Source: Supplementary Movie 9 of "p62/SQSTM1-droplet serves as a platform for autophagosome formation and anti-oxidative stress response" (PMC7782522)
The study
The authors examine cytoplasmic bodies containing the autophagy adaptor protein p62/SQSTM1, asking what their physical properties are, how autophagy deals with them, and how they relate to Keap1, a p62-binding protein that is the adaptor of the ubiquitin ligase for the stress-response transcription factor Nrf2. KMN003 is a Keap1-binding compound, derived from the inhibitor K67, used to interfere with the binding between Keap1 and p62.

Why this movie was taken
It is the drug-treated counterpart of a movie of GFP-Keap1 in Huh-1 cells without the compound. Huh-1 human hepatocellular carcinoma cells, which have high endogenous p62, were transfected with GFP-Keap1; 24 h later they were placed in regular medium with 10 µM KMN003 and filmed live. Single panel, greyscale; the only signal is GFP-Keap1 (brighter means more GFP-Keap1). p62 itself is not labelled. The printed clock runs from 0 min to 5 h over 301 frames, so about 1 min per frame. Exactly when the compound was added relative to time 0 is not stated. Scale bar 10 µm.

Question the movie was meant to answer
How do the distribution of GFP-Keap1 and any structures labelled with it behave over time in the presence of KMN003?

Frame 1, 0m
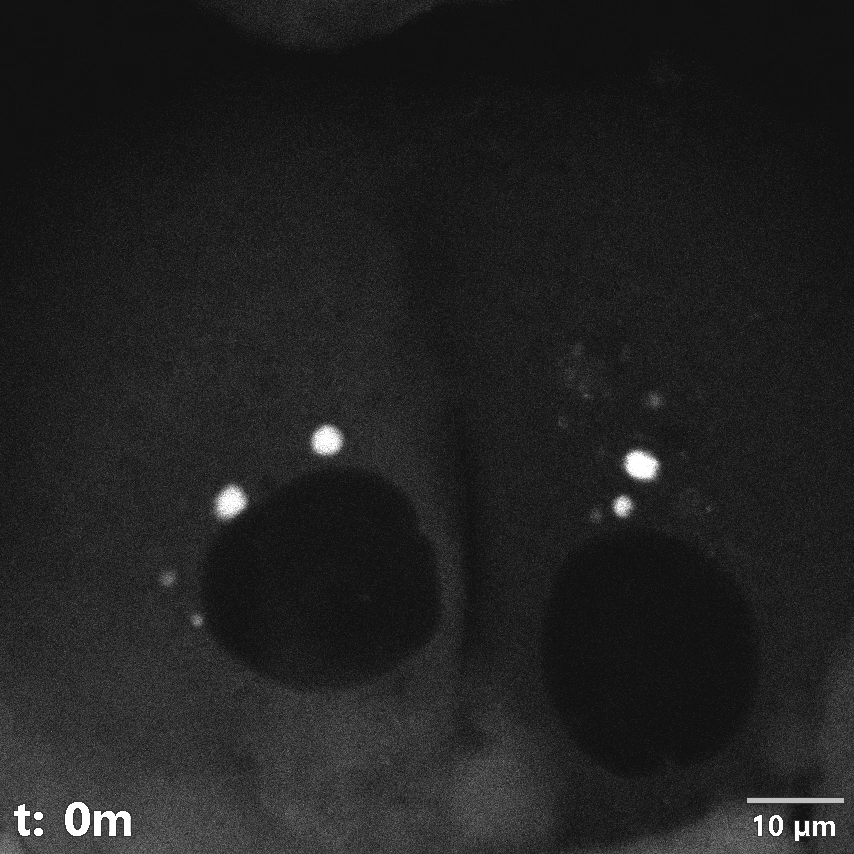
In these Huh-1 hepatocellular carcinoma cells, Keap1 is divided between a dilute cytosolic pool and highly concentrated bodies. From other work, p62 forms filaments through its PB1 domain [PMC6978347], which condense with ubiquitinated proteins into liquid-like or gel-like droplets that autophagy can engulf. Keap1 docks on p62 through p62's Keap1-interacting region, most tightly when that region is phosphorylated [PMC10350833]. This competes with Nrf2 for Keap1, so Nrf2 escapes ubiquitination and activates stress-response genes. KMN003 targets that docking, so the movie tests whether Keap1 stays in the bodies once its hold on p62 is weakened.

At the start, two neighbouring cells each keep GFP-Keap1 out of a large nucleus, spread it dimly through the cytoplasm and hold two bright bodies near the nucleus. The largest are about 3 µm across, and their Keap1 signal exceeds the display range, so their true enrichment is even higher than it looks. The left cell's pair is nearly round, as surface tension would produce in a fluid condensate, whereas the right cell's largest body is oval, so rounding is not complete everywhere. Smaller, dimmer bodies lie nearby, either poorer in Keap1 or partly out of focus. The bodies probably contain p62, which is unlabelled. The compound has therefore not emptied them of Keap1 by now, but its exposure time is unknown, so this frame cannot show whether they resist it or have only just met it.

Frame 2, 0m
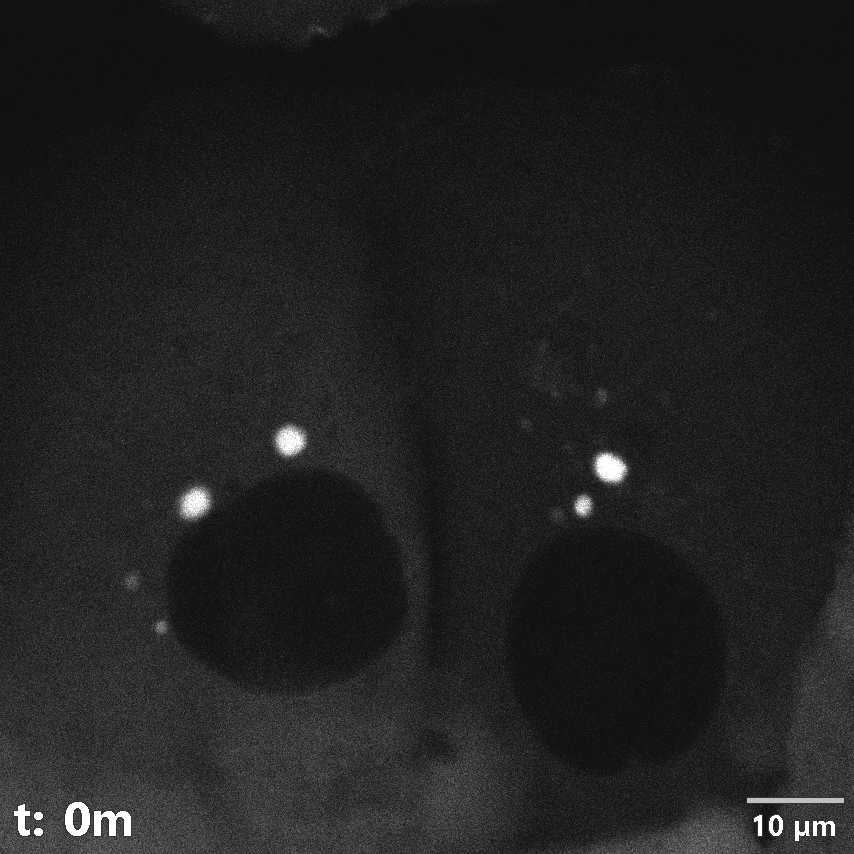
The Keap1 bodies persist over this first interval, which the clock puts at under a minute: both cells keep their two bright bodies, and the nuclei still exclude GFP-Keap1. The bodies' signal changes by only a few per cent, but their cores are clipped at the top of the display range, so a modest loss of Keap1 would be hidden. The nuclei, bodies and neighbouring cells all shift together by about 4 µm, so this is movement of the field rather than migration or transport.

Within that common shift, the two bright bodies in the right-hand cell turn slightly about each other but neither fuse nor separate appreciably, while a dim body farther from that nucleus moves roughly 2 µm relative to it. Small bodies probably diffuse or are carried by cytoplasmic motion more readily than large ones, though a slight focus change could contribute. Such a short interval says little about KMN003: Keap1 could still leave slowly, or be held by high local p62 concentration despite a weakened bond.

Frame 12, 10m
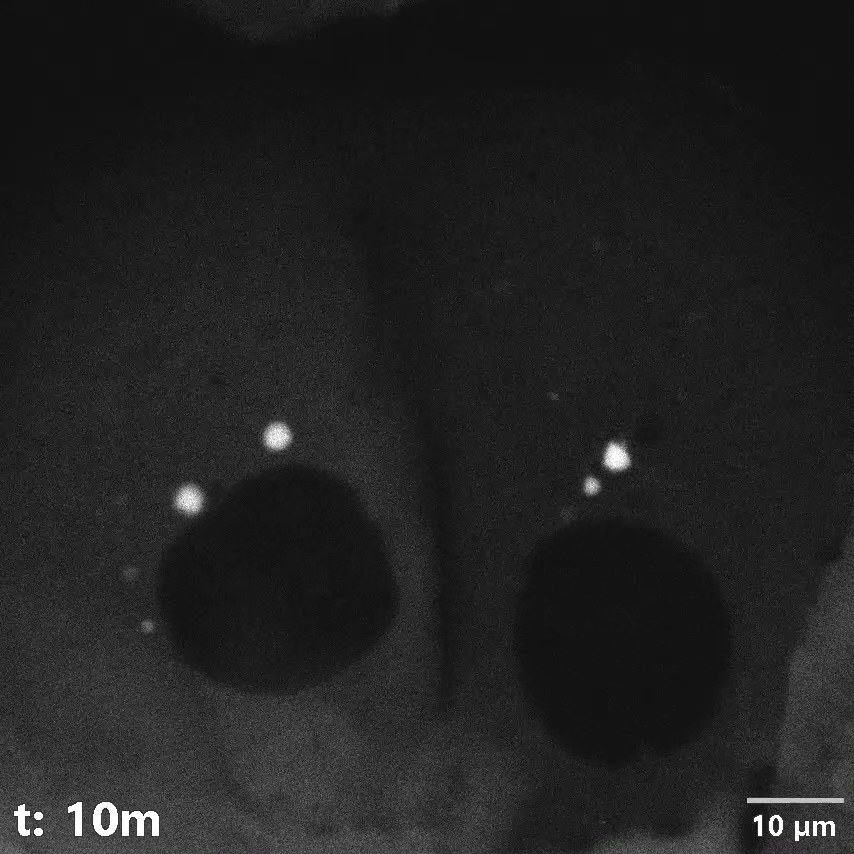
The bodies are already losing GFP-Keap1 substantially, in both cells. Their brightest cores exceed the display range at the start, which hides part of the loss, yet even the displayed total falls by about a fifth in the left cell's bodies and by a third or more in the right cell's. The clipped cores shrink to a small fraction of their first area, and the smaller bright body in the right cell dims visibly. Most of the faint bodies farther from that nucleus are no longer visible. Cytosolic GFP-Keap1 does not dim at all, so uniform bleaching is an unlikely sole explanation. This fits KMN003 weakening Keap1's docking on p62, so that Keap1 leaves faster than it rebinds. Small bodies could lose it sooner because they have more surface for their volume, but focus drift could also hide them.

The largest body in the right cell still looks very bright, partly because of that clipping, and becomes less elongated. The smaller one moves closer, from about 5 to 4 µm between centres, without fusing. Because p62 is invisible here, its scaffold could remain while Keap1 leaves; autophagic removal of whole bodies would also be possible for those that disappeared.

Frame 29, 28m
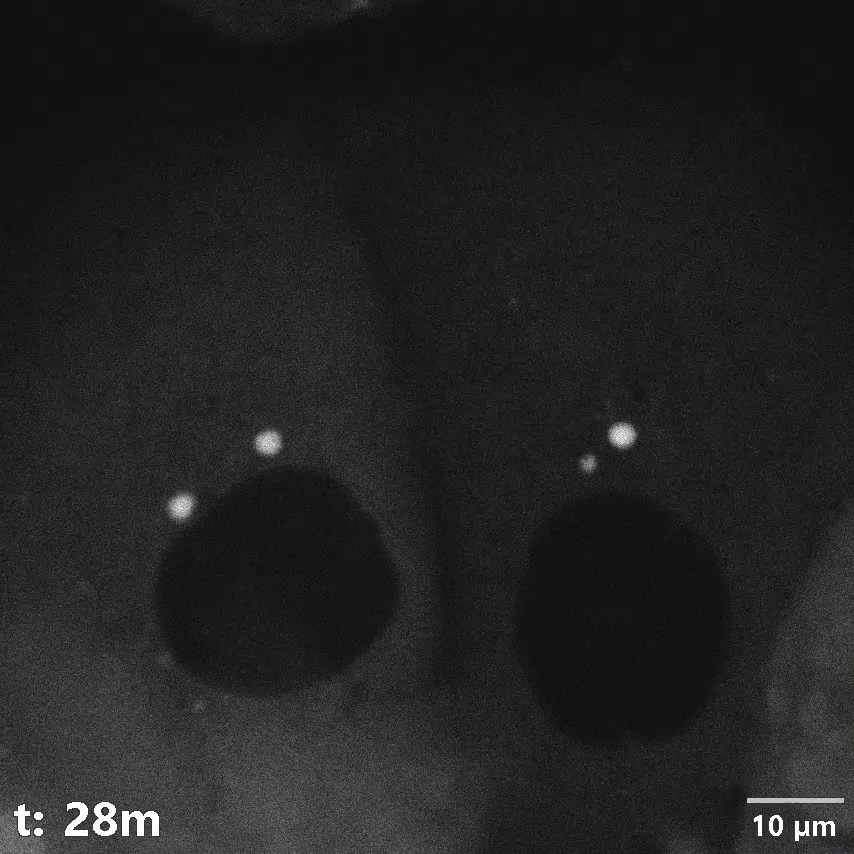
Keap1 continues to drain slowly from the bodies while they stay intact. The right cell's smaller body shrinks and dims through most of the interval, and its large partner, the brightest body at 10 min, is now about as bright as the left cell's pair, which have also shrunk slightly. The lower-left body's brief dips and recoveries are probably focus changes, but the overall decline outlasts them. This fits slow net dissociation of Keap1 from a persisting, probably p62-rich scaffold, although bleaching may contribute. The cytosol would hardly brighten even if all this Keap1 were released, because the bodies occupy so little of the cell's volume.

The right cell's large body relaxes from an angular outline to a nearly perfect sphere, as surface tension would produce in a fluid condensate, though rotation could mimic this. It and its partner largely follow their nucleus as it shifts, with no fusion. Very faint small bodies still lie along the left nucleus, so not all have been lost.

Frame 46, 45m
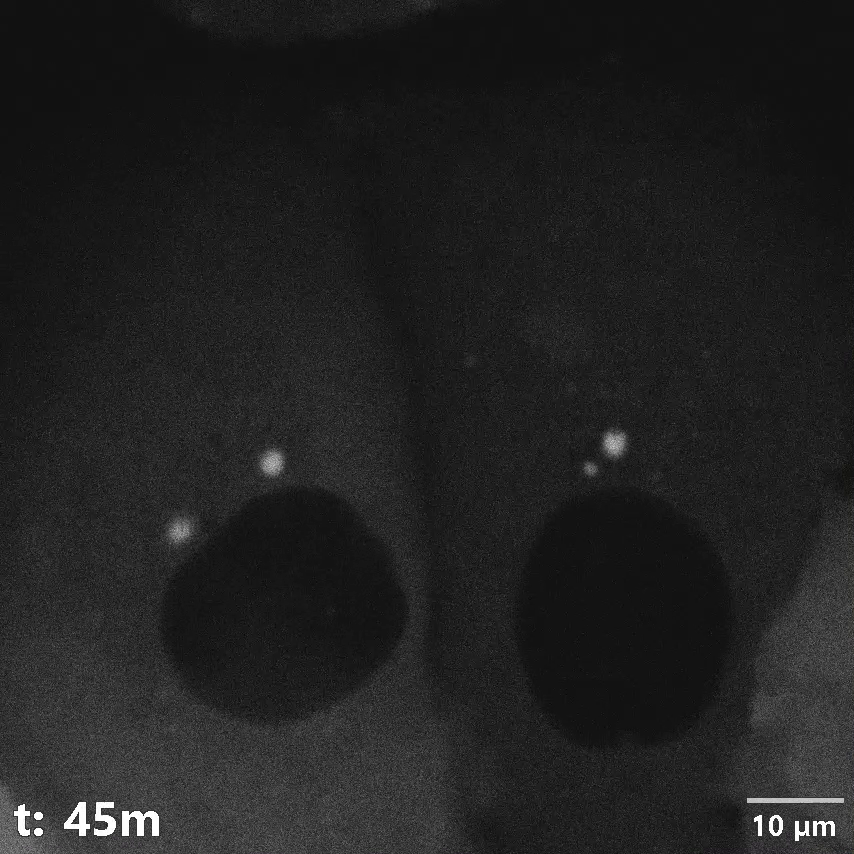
Keap1 is now draining from all four bodies in both cells, and concentration within them falls more clearly than size. The three large bodies dim steadily but shrink only slightly, to about 2.5 µm, while the right cell's small body remains visible as a compact remnant. Selective loss of Keap1 from a persisting scaffold, probably p62, would look like this. Piecemeal removal by autophagy should shrink a body without diluting what remains, and sudden lysosomal quenching of GFP should make one vanish abruptly; neither is seen. Bleaching may contribute, and the left cell's lower body also blurs, so part of its late dimming is probably focus.

The right cell's pair draws nearer, to under 4 µm between centres, without fusing. The left pair follows its nucleus as that shifts about 2 µm, suggesting shared movement of the perinuclear cytoplasm. Faint bodies beside the left nucleus nearly disappear as others appear in the right cytoplasm, so movement through the focal plane could explain both; new condensation is not established.

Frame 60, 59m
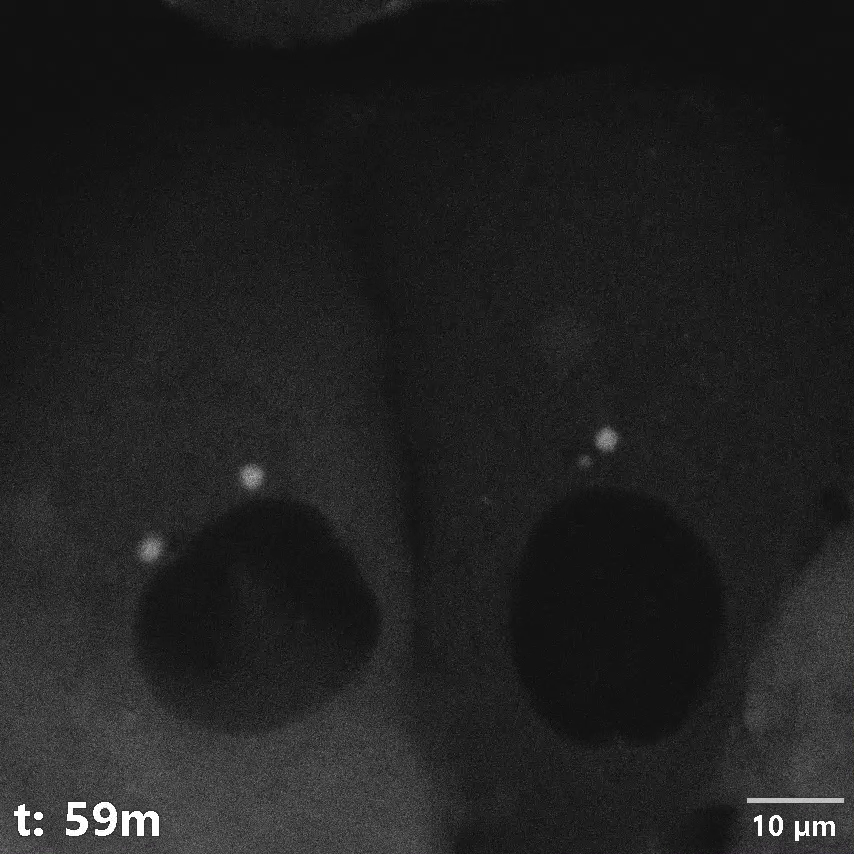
Keap1 keeps draining from the bodies, and the right cell's small body shows it most clearly: it fades to a faint speck while remaining separate from its large partner, about 3.3 µm away. It has therefore not been lost by fusion. The three large bodies dim only modestly and stay compact and round, so the scaffold, probably p62-rich, still holds concentrated Keap1. Cytosolic GFP-Keap1 does not fall in parallel, which again argues against bleaching as the sole cause. Slow release under KMN003 remains the simplest reading, but without labelled p62 or an untreated comparison here, it is not proven.

The left nucleus shifts about 3 µm while the right one barely moves, and its two bodies travel with it, supporting shared movement of the perinuclear cytoplasm. A faint, patchy haze develops within that nucleus. Nuclear import should give a more even rise, so this is probably cytoplasm above, below or in a fold of the nucleus entering the focal plane as the nucleus tilts or deforms.

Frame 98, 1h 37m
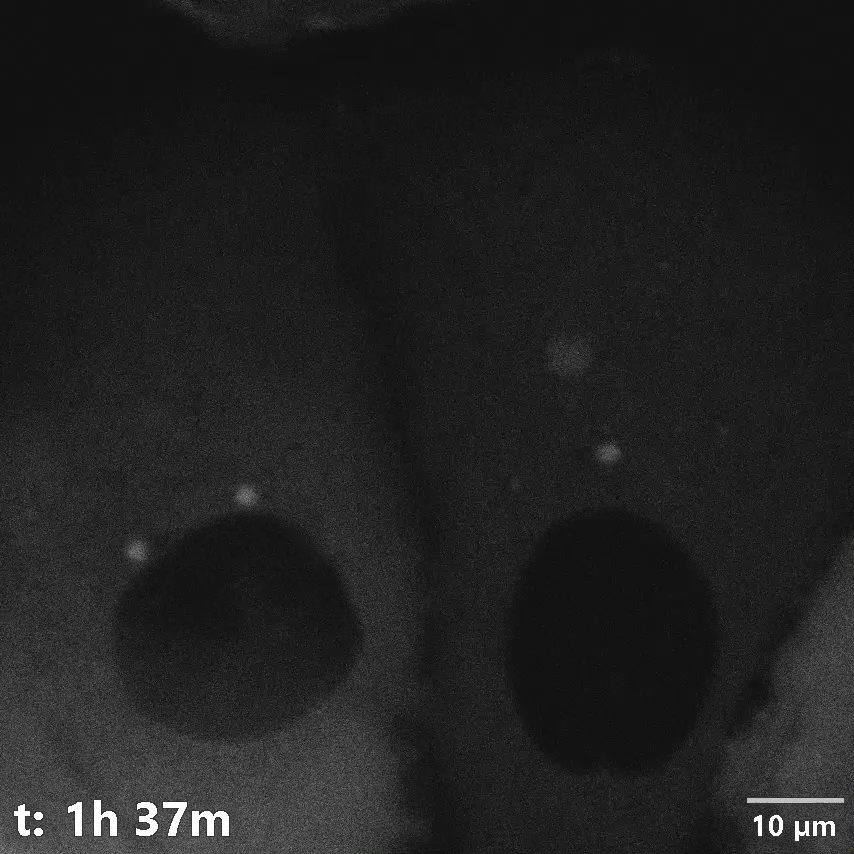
Keap1 continues to drain from the three large bodies, which lose roughly 40 to 50% of their remaining enrichment but stay compact, just under 2 µm across at half brightness. Cytosolic GFP-Keap1 stays essentially level, so bleaching cannot be the main cause, and a weakened hold on a persisting, probably p62-rich scaffold still fits best.

The right cell's small body appears to fuse with its large partner. The two draw together from 3.4 µm between centres, touch by about 1 h 8 min, and form a teardrop whose point is gradually taken in until a single, nearly round body remains at about 1 h 20 min. The signal does not drop abruptly as the small body disappears. Overlap at different depths is not excluded, but this sequence is what coalescence looks like, and about ten minutes for so small a pair suggests a viscous, gel-like body rather than a freely flowing one.

Farther from that nucleus, a dim, rounded structure about 5 µm wide at 59 min becomes clearer. It narrows as it brightens while its summed signal hardly changes, which favours a body moving into focus over new condensation. The left nucleus keeps its faint haze without filling progressively, which does not suggest ongoing nuclear import of Keap1.

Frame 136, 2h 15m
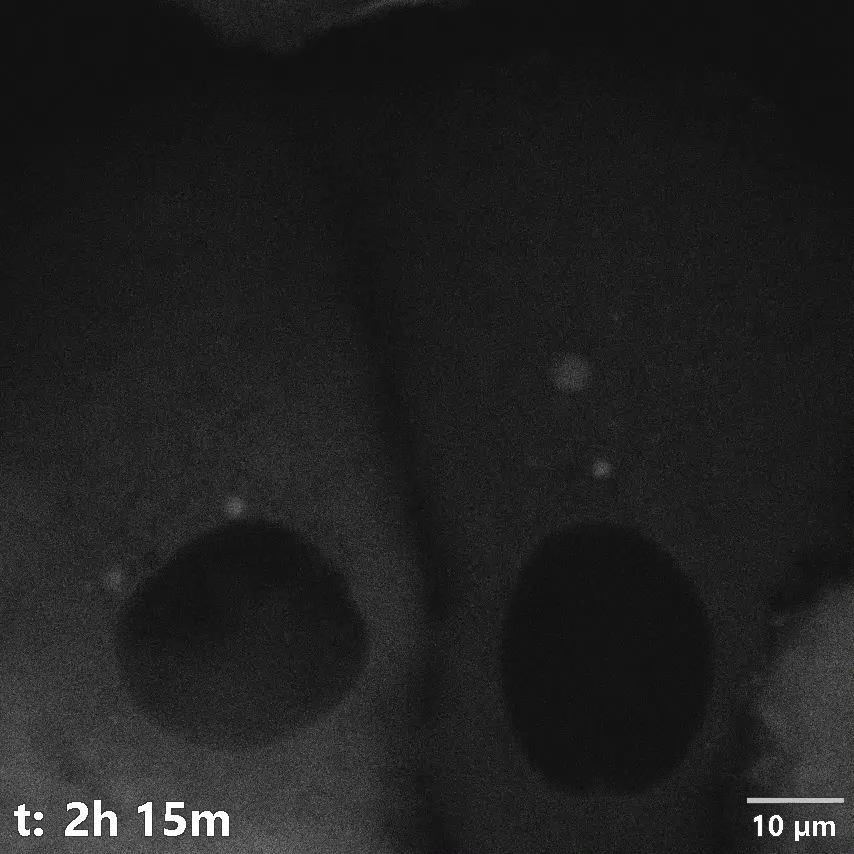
Keap1 continues to drain from the left cell's bodies, now at clearly different rates. The lower body loses about half of its remaining enrichment and its partner about a third, so the lower one ends the dimmer of the two but still at roughly twice the cytosolic level. The right cell's perinuclear body behaves differently: it narrows to about 1.5 µm while its peak falls only slightly. Shrinkage with little further dilution could mean that some scaffold, probably p62-rich, is dissolving or being removed by autophagy, although part of it may be a return to sharper focus. Cytosolic GFP-Keap1 does not fall, so gradual release under KMN003 still fits the left cell better than bleaching does.

The lower body slides about 3 µm relative to the left nucleus, widening its gap from its partner to about 14 µm, so the two are not rigidly held to the nucleus or to each other. Small Keap1-free spots lie beside it while it is still bright, so they are separate structures, probably vesicles or lipid droplets, with no visible engulfment.

The right cell's larger structure sharpens to about 4 µm at its faint edge yet stays dim. It brightens only as it narrows, which favours a Keap1-poor body moving into focus over a bright one seen out of focus.

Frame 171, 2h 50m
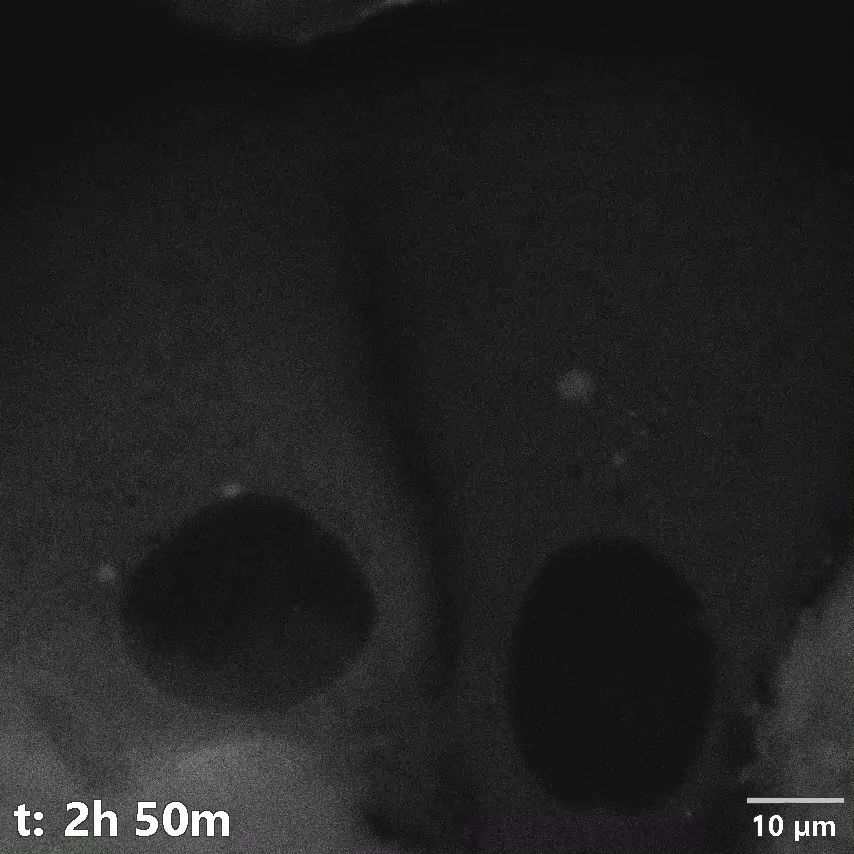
The right cell's perinuclear body appears to break up at the end of this interval. It dims slowly and stays compact until about 2 h 45 min; then, within about three minutes, it stretches, shows two lobes of similar brightness and gives way to two faint specks a few micrometres apart, one of which moves off and is lost while the other stays near the nucleus. A Keap1-poor scaffold, probably p62-rich, could be pulled apart by cytoplasmic forces as it loosens. Alternatively, two bodies that never fully merged could be separating again. The summed signal drops only as the specks part, so one fragment probably also leaves focus. Untreated Huh-1 cells in a companion movie show a bright body dividing in the same way, so division itself need not be caused by KMN003.

The left cell's bodies keep nearly the same low enrichment. The lower one nearly vanishes at about 2 h 27 min and then returns, so that dip was focus. Its partner shrinks and looks flattened as the nucleus moves about 2 µm toward it, perhaps squeezing it. The haze within that nucleus recedes, again arguing against Keap1 import.

The right cell's 4 µm body holds its dim Keap1 level. It came into focus only recently, so any earlier loss from it was not seen.

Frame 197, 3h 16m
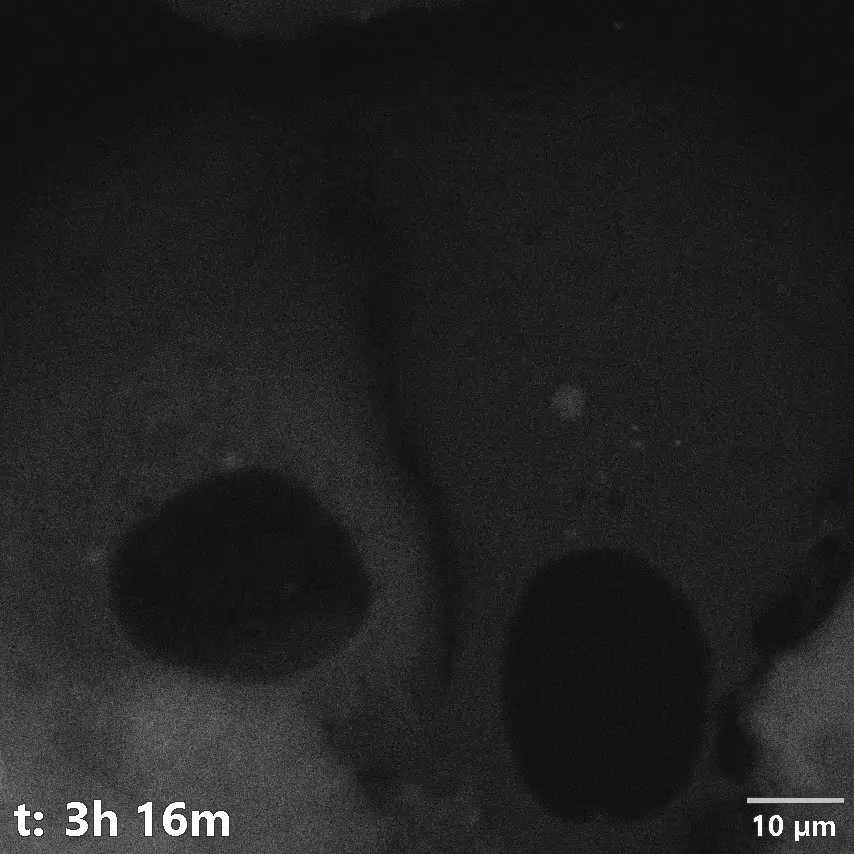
Keap1 in the left cell's two perinuclear bodies falls below twice its cytosolic level. Both dim mostly within the first 10 to 15 min, then linger as faint patches, with small fluctuations that are probably focus. The surrounding cytosol does not dim, so continued loss of Keap1 enrichment under KMN003 still fits. Because p62 is unlabelled, the end state could be a scaffold stripped of Keap1 or one that is itself dissolving. Both patches move with the nucleus as it shifts about 2 to 3 µm, so they remain associated with the perinuclear cytoplasm.

The right cell's 4 µm body dims only slightly and keeps its size, so it is now the most Keap1-rich body in view. How bright it was at the start is unknown, because it was then out of focus; it may release Keap1 more slowly, or simply have more to lose. The speck nearer that nucleus, left from the broken-up body, fades further, while tiny specks shift around it without visible fusion or splitting.

The left nucleus loses nearly all its remaining haze, supporting out-of-focus cytoplasm rather than Keap1 import.

